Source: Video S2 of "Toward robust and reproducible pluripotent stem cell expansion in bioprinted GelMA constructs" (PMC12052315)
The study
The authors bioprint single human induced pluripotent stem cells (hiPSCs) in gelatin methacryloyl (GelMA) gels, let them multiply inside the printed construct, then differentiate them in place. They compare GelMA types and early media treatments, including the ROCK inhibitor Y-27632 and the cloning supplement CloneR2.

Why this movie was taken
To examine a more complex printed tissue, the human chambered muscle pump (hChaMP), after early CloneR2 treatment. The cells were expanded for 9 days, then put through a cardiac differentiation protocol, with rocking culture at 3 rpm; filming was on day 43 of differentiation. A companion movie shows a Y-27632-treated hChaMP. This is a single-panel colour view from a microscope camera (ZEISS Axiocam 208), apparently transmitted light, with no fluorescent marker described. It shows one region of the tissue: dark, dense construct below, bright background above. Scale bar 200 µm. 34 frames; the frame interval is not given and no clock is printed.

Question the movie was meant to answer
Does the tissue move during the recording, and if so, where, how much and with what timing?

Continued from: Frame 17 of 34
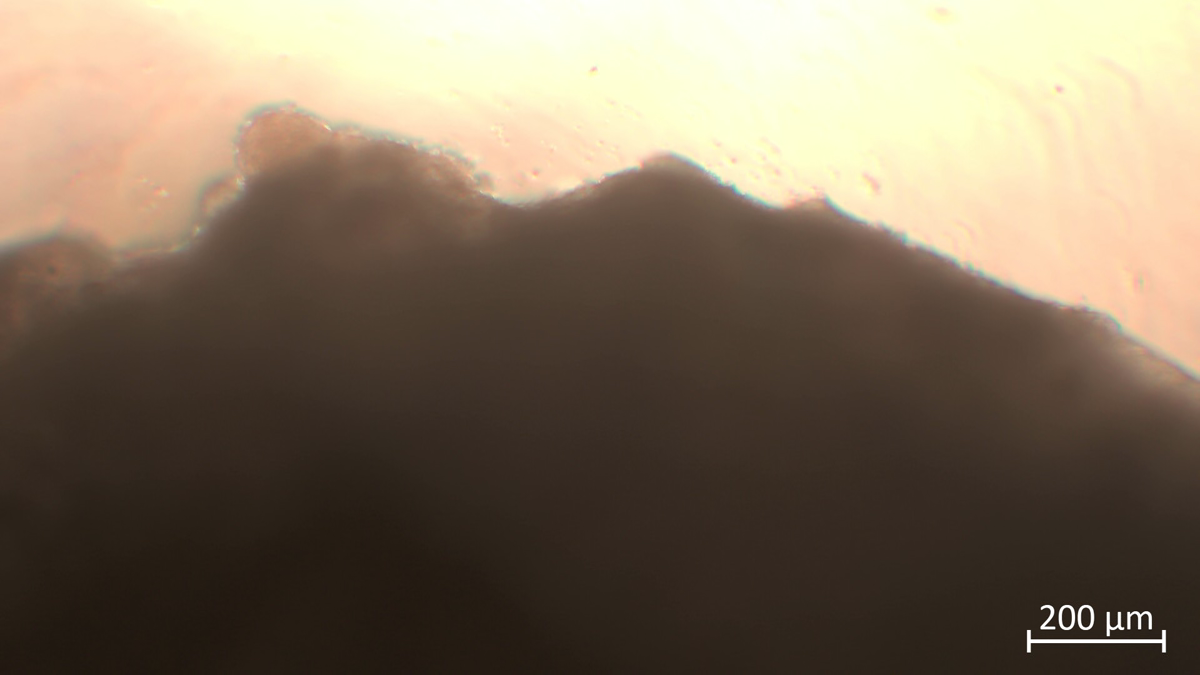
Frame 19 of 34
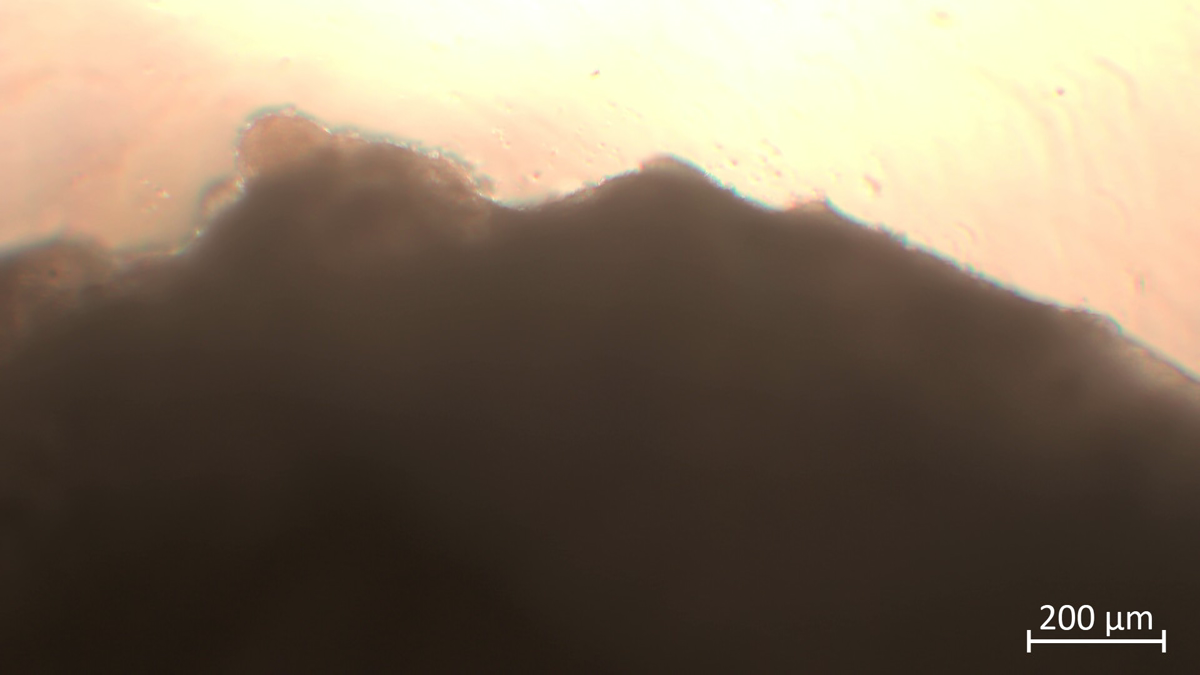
The heart tissue settles inward a fifth time, close to schedule: its margin barely moves in the first step, then drops by about 3 µm in the second. The settlings are now spaced four, five, four and four steps apart, so a regular driver is well supported. Spontaneously firing cells could set it, with coupled cardiomyocytes pulling the whole edge inward at each firing.

Far specks sink by 4-5 µm and also slide about 4 µm toward the flank, while the margin moves 1 µm or less sideways, so tissue and medium are not moving as one piece. The faint curved pattern in the background beyond the flank does not follow them; if it belongs to the dish, which is uncertain, the dish is still.

The central peak and flank bump keep their resting distance, so their local patch is still relaxed. If it answers every second stroke, the notch between them should close within the next steps; if it stays open, the alternation seen so far was chance.

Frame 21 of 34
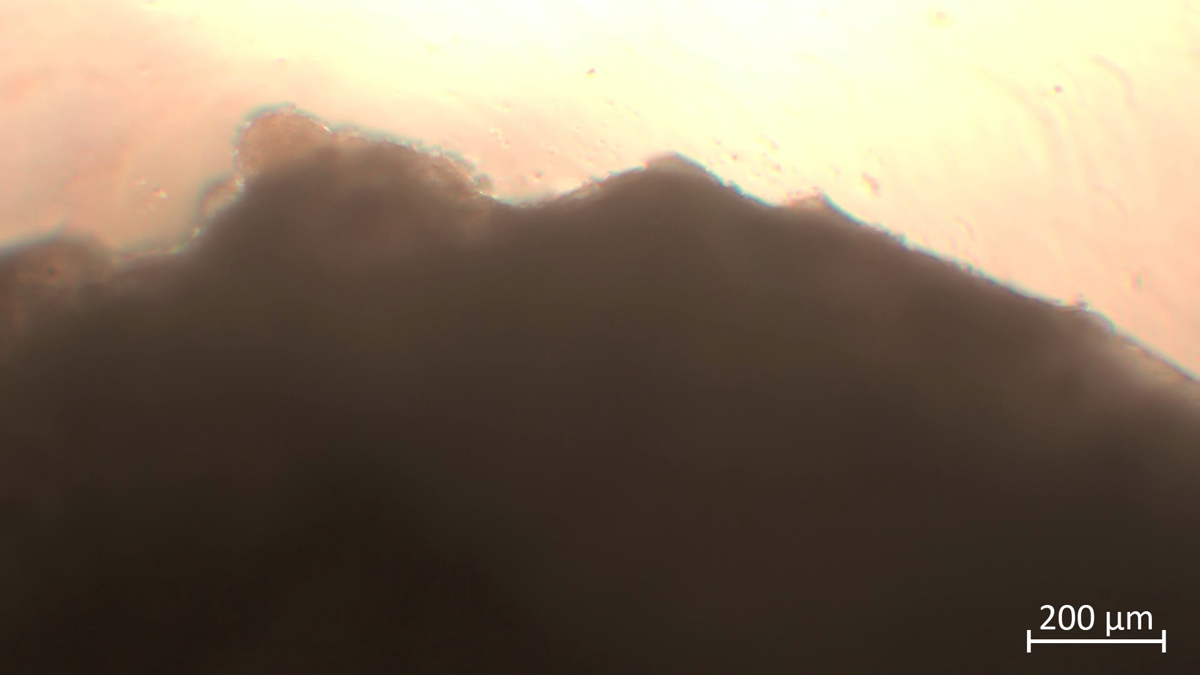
The heart tissue shortens locally a third time, on schedule. In the first step the margin only slides 3-4 µm toward the bud end. In the second the central peak jumps nearly 8 µm toward the flank while the flank bump stays and the margin beyond it moves about 5 µm the opposite way, so peak and bump come about 7 µm closer in a single step. Specks outside the notch are pushed outward by about 8 µm.

Shortenings have now begun at frames 3, 12 and 21, nine steps apart each time, and each followed every second settling. This supports a patch of cardiomyocytes beating at half the rate of the construct's overall movement. The crest also looks sharper, so it may tilt or shift in depth as it is pulled, but a focus change alone would not move the bump, the far flank and the specks in this pattern.

The whole margin lifts by 2-5 µm, most at the bump and least at the bud, and far specks rise by 2-5 µm, so part of the motion is still shared with the medium.

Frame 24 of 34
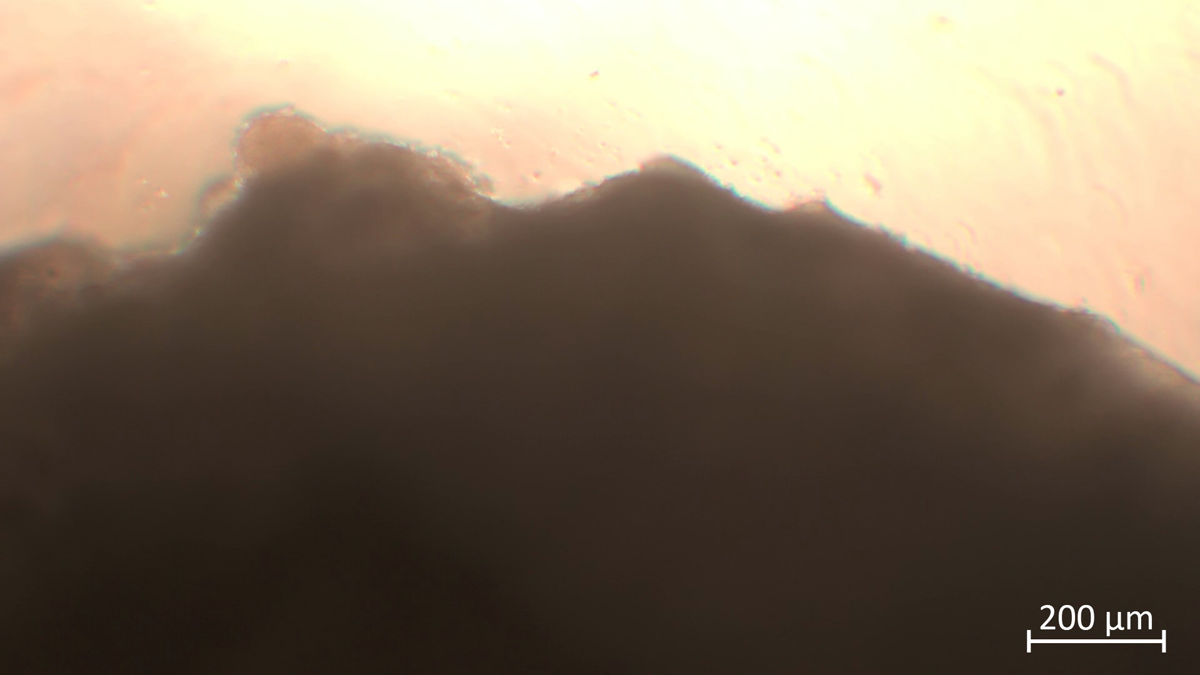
The heart tissue holds its local shortening and then releases it. The central peak and flank bump stay 7-9 µm closer than at rest for two steps, during which the margin from bud to flank slides 2-3 µm away from the bud end while far specks barely follow. In the third step the peak slips about 7 µm back toward the bud and the gap opens almost fully. Specks outside the notch sink back by 6-7 µm.

This is the third complete contraction and recoil at the same place, and the shortened state again lasts about three frames. Cardiomyocytes shortening and then clearing calcium, with elastic matrix pulling the landmarks apart, fit it well. The softened crest may reflect a depth shift as the tissue relaxes.

The release coincides with a sixth inward settling, of about 1-4 µm and most at the flank bump. Far specks sink by 2-5 µm. Settlings are now four, five, four, four and five steps apart, so the regular rhythm holds.

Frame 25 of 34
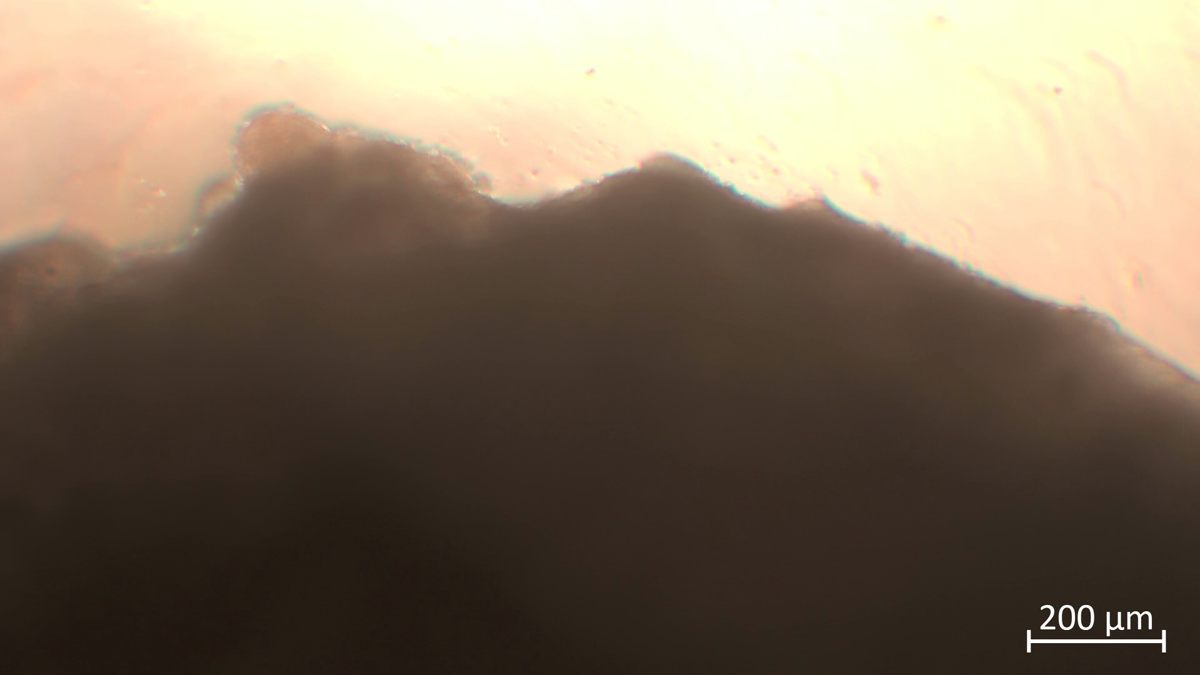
The heart tissue rebounds outward straight after its sixth settling, with the local patch relaxed. Its margin lifts almost evenly by about 3 µm, and the central peak and flank bump stay at their resting distance, having already recoiled in the previous step. The lifts are now four, four, five, four and four steps apart.

An even lift without local strain is what followed the settlings at frames 6 and 15 too, so the patch between peak and bump again skips this stroke. Pacemaker-like cells could be firing at every stroke while cardiomyocytes here recover too slowly, or receive the signal too weakly, to shorten each time; that remains a guess.

Far specks lift by about 3 µm as well but slide 4-6 µm toward the bud end, while the tissue moves sideways by 1-2 µm at most. The vertical part of the cycle is therefore shared and might include dish movement, but the sideways part belongs to the medium alone in this step.

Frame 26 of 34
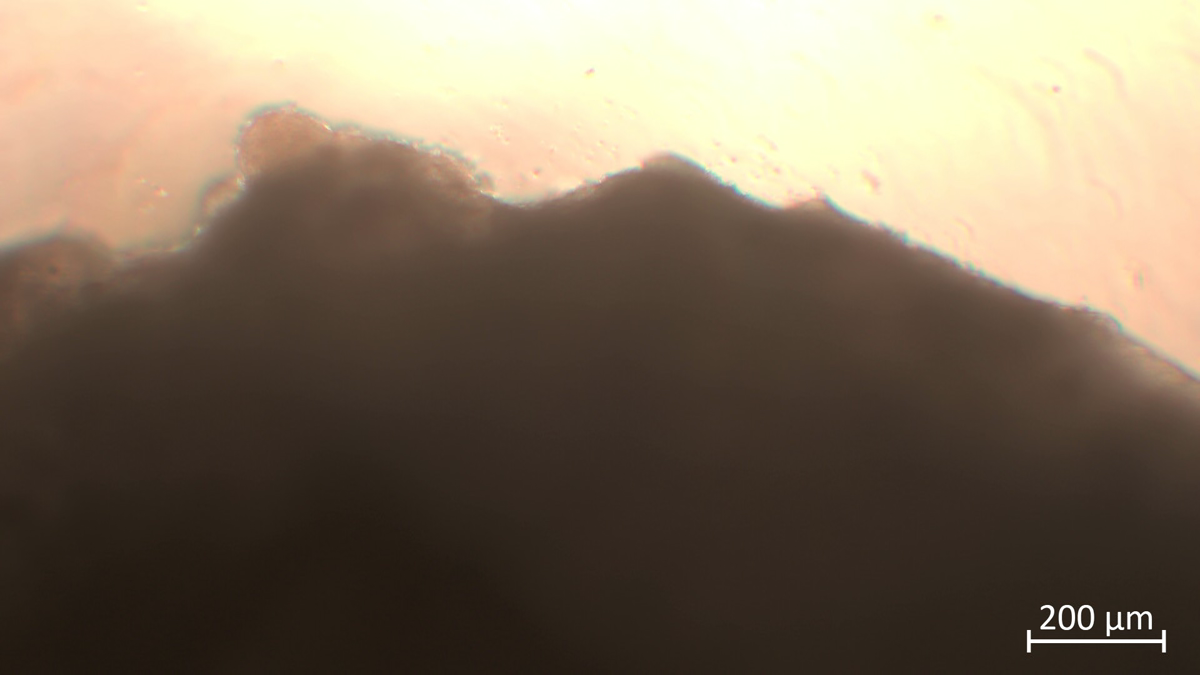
The heart tissue slides toward the flank as a whole, by 2-3 µm from the bud to the far margin, while far specks stay or slip up to 2 µm the other way. Vertical change is below 1 µm. The central peak, flank bump and bud keep their spacing within about 1 µm, so this is bodily movement of the construct rather than shortening of the visible edge.

A shifted dish would not send tissue and specks in opposite directions. The construct is probably pulled by muscle outside this stretch, or springs back elastically after the earlier slide toward the bud end. Similar slides came one step after the lifts at frames 12 and 21, and together with the lifts at frames 8 and 17, so they belong to every stroke of the rhythm, whether or not the notch closes. This separates two movements: a whole-edge swing at each stroke, and a local contraction at every second one.

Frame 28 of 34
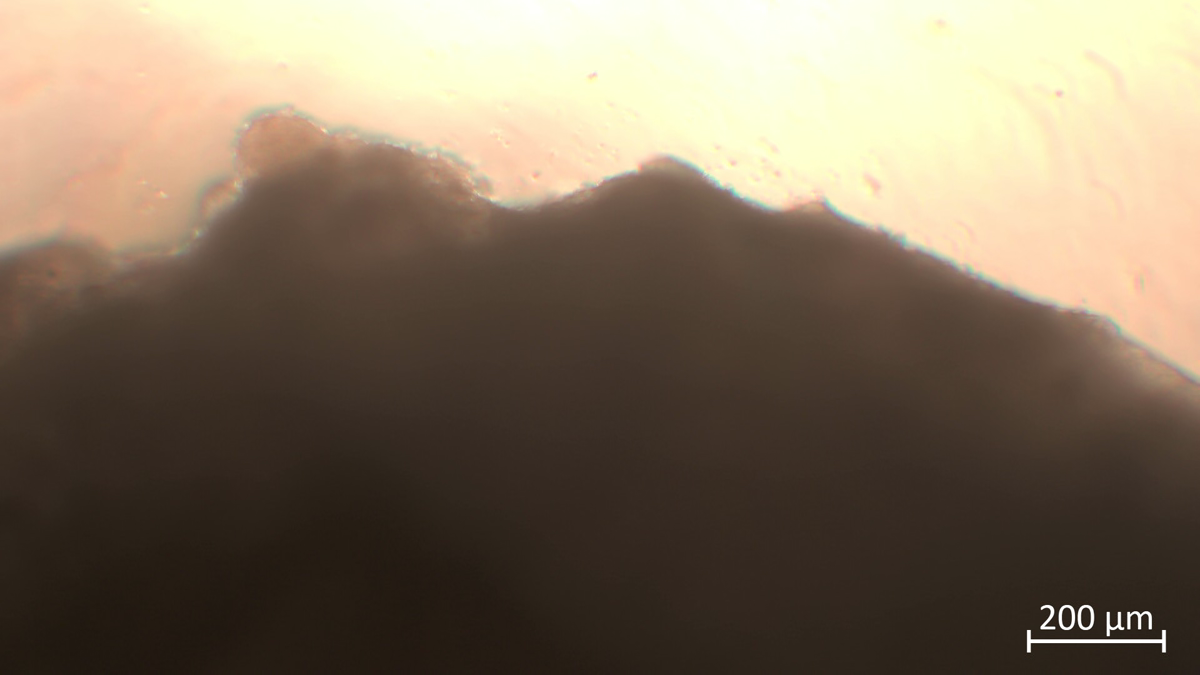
The heart tissue settles inward a seventh time, with its local patch still relaxed. The margin first slides 1-2 µm toward the bud end, then drops by about 3-4 µm. The central peak and flank bump keep their resting distance. Settlings are now four, five, four, four, five and four steps apart, so the driver stays regular.

Far specks fall by 4-6 µm in the second step and slide 4-5 µm toward the flank, while the margin slips slightly toward the bud end. Fluid dragged only by this edge should move less with distance, so the larger shared drop could mean that other parts of the chamber pump the medium, or that the dish moves. The opposite sideways motion favours pumping, and the faint background pattern beyond the flank does not drop with the specks, although it may not belong to the dish.

In an earlier hChaMP, cardiac muscle moved liquid with each contraction (PMC10636629), so stirred medium is plausible here. If the alternation holds, the notch should close next.

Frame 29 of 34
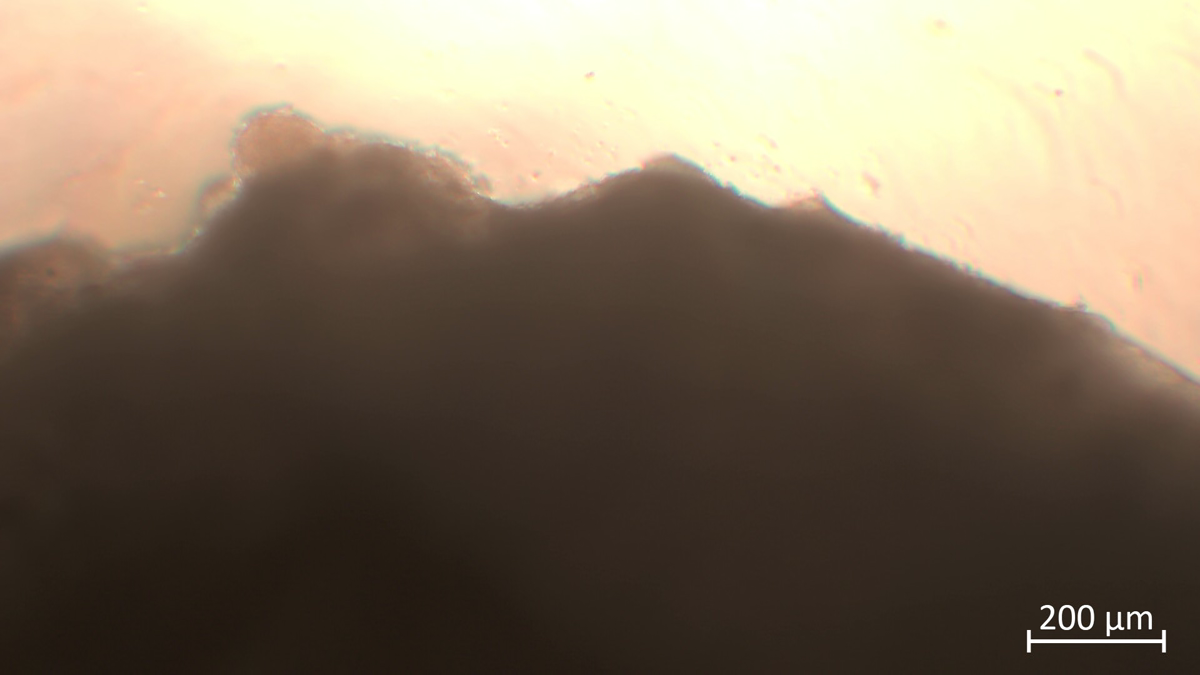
The heart tissue shortens locally a fourth time. The central peak moves 2-3 µm toward the flank while the flank bump moves 3 µm and the margin beyond it 6-7 µm the other way, so peak and bump come 5-6 µm closer. Bud and peak move apart by about 5 µm, as though the tissue between them were stretched by the contracting patch. Specks outside the notch rise by about 5 µm or more.

Shortenings have now begun at frames 3, 12, 21 and 29, nine, nine and eight steps apart, and again one step after every second settling. A patch of paced cardiomyocytes explains this repeat in place, direction and timing.

The margin lifts by about 3-4 µm at the peak and bump but only about 1 µm at the bud and at most about 1 µm for far specks. This time the outward motion fades with distance from the contracting stretch, as it should if tissue is displacing the medium rather than a dish carrying it.

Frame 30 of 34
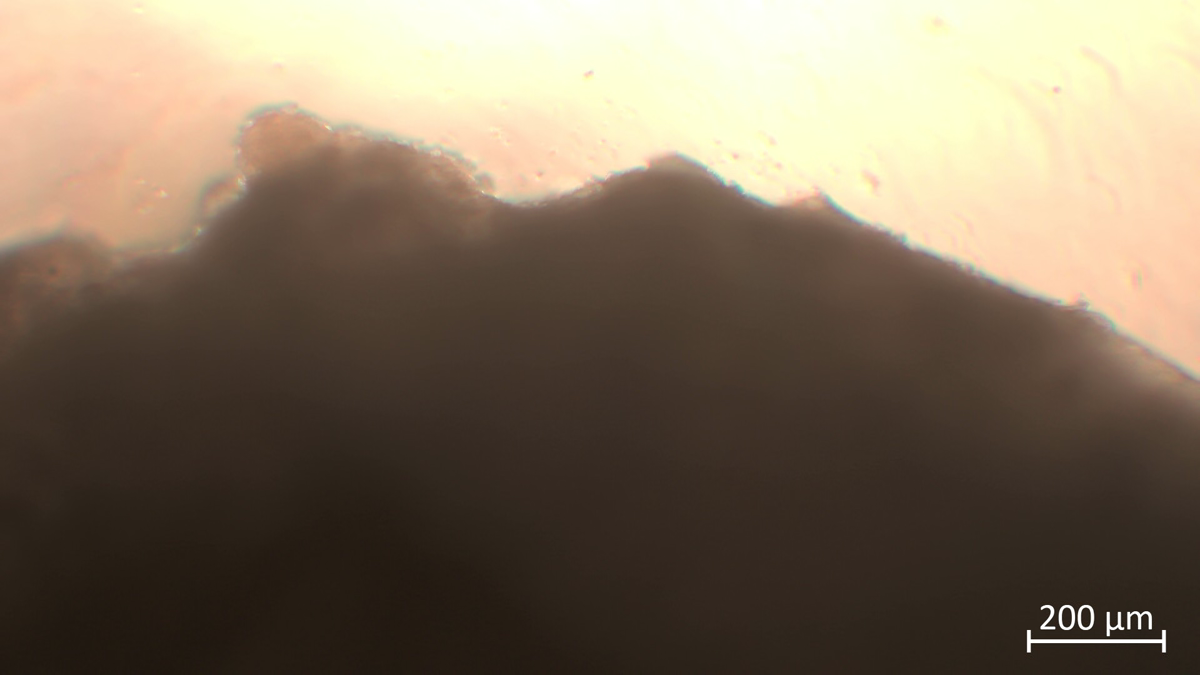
The heart tissue completes its fourth shortening while sliding toward the flank. The bud and central peak move 6-7 µm, the flank bump 4 µm and the margin beyond it 1-2 µm, so the edge is compressed progressively along its length. The peak-bump gap narrows by a further 2 µm, to about 8 µm below rest, and the bud comes about 5 µm closer to the far flank. Far specks slip 2-3 µm the opposite way.

Dish movement would carry all these points together, and tilting would not close the same notch by the same amount on each occasion. Cardiomyocytes between the landmarks are probably still shortening, while elastic return of the whole construct, seen at this phase in earlier cycles, adds the common slide.

The margin also lifts by about 2-3 µm, with far specks rising by 2-4 µm, so a shared component remains. Beating of this patch is now the best explanation; its force and real rate stay unmeasured without the frame interval.

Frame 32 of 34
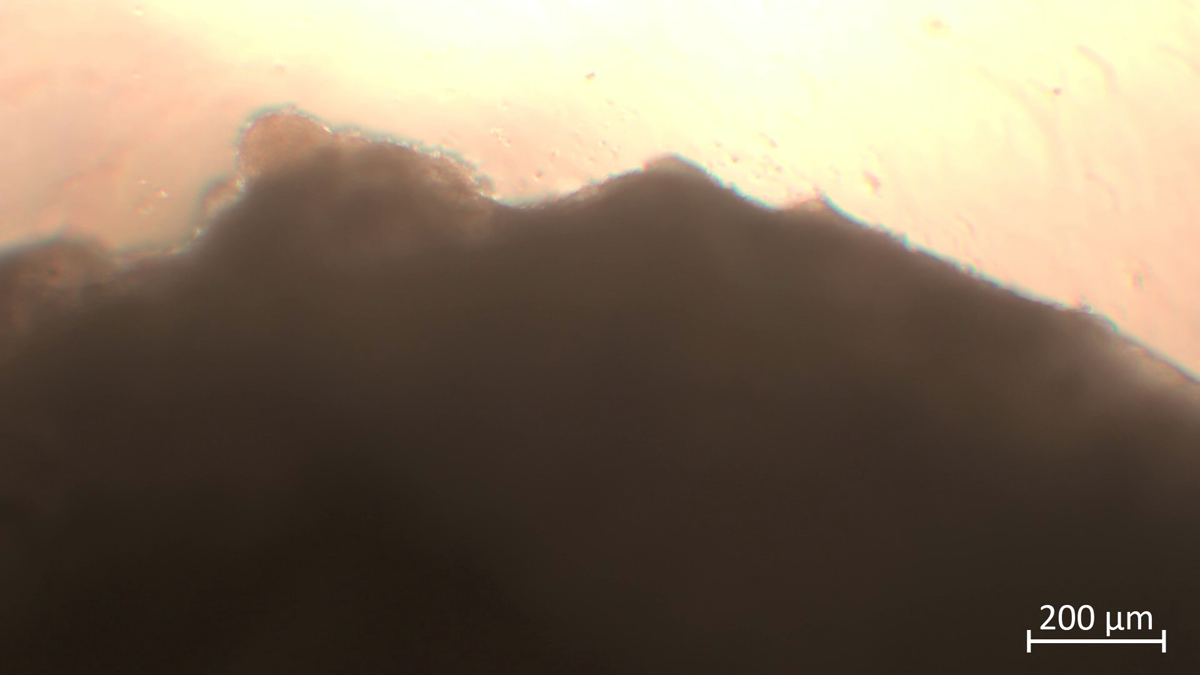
The heart tissue stays shortened for one more step and then begins to relax. The central peak and flank bump hold about 8 µm below their resting distance, then move apart by about 3 µm as the peak slips back toward the bud; the bump hardly moves sideways. Relaxation as calcium is cleared would let the matrix recoil in this way, though it is incomplete so far.

The release starts together with an eighth inward settling, of about 2-3 µm. Settlings are now spaced four, five, four, four, five, four and four steps apart, as steady as pacing by spontaneously firing cells could be. Far specks sink by 3-4 µm and slide toward the flank by 2-3 µm, so the inward part is shared with the medium as before.

That shared part may be medium pumped by the whole chamber, and some dish movement cannot be excluded. It does not weaken the local evidence, because it leaves the distance between peak and bump unexplained.

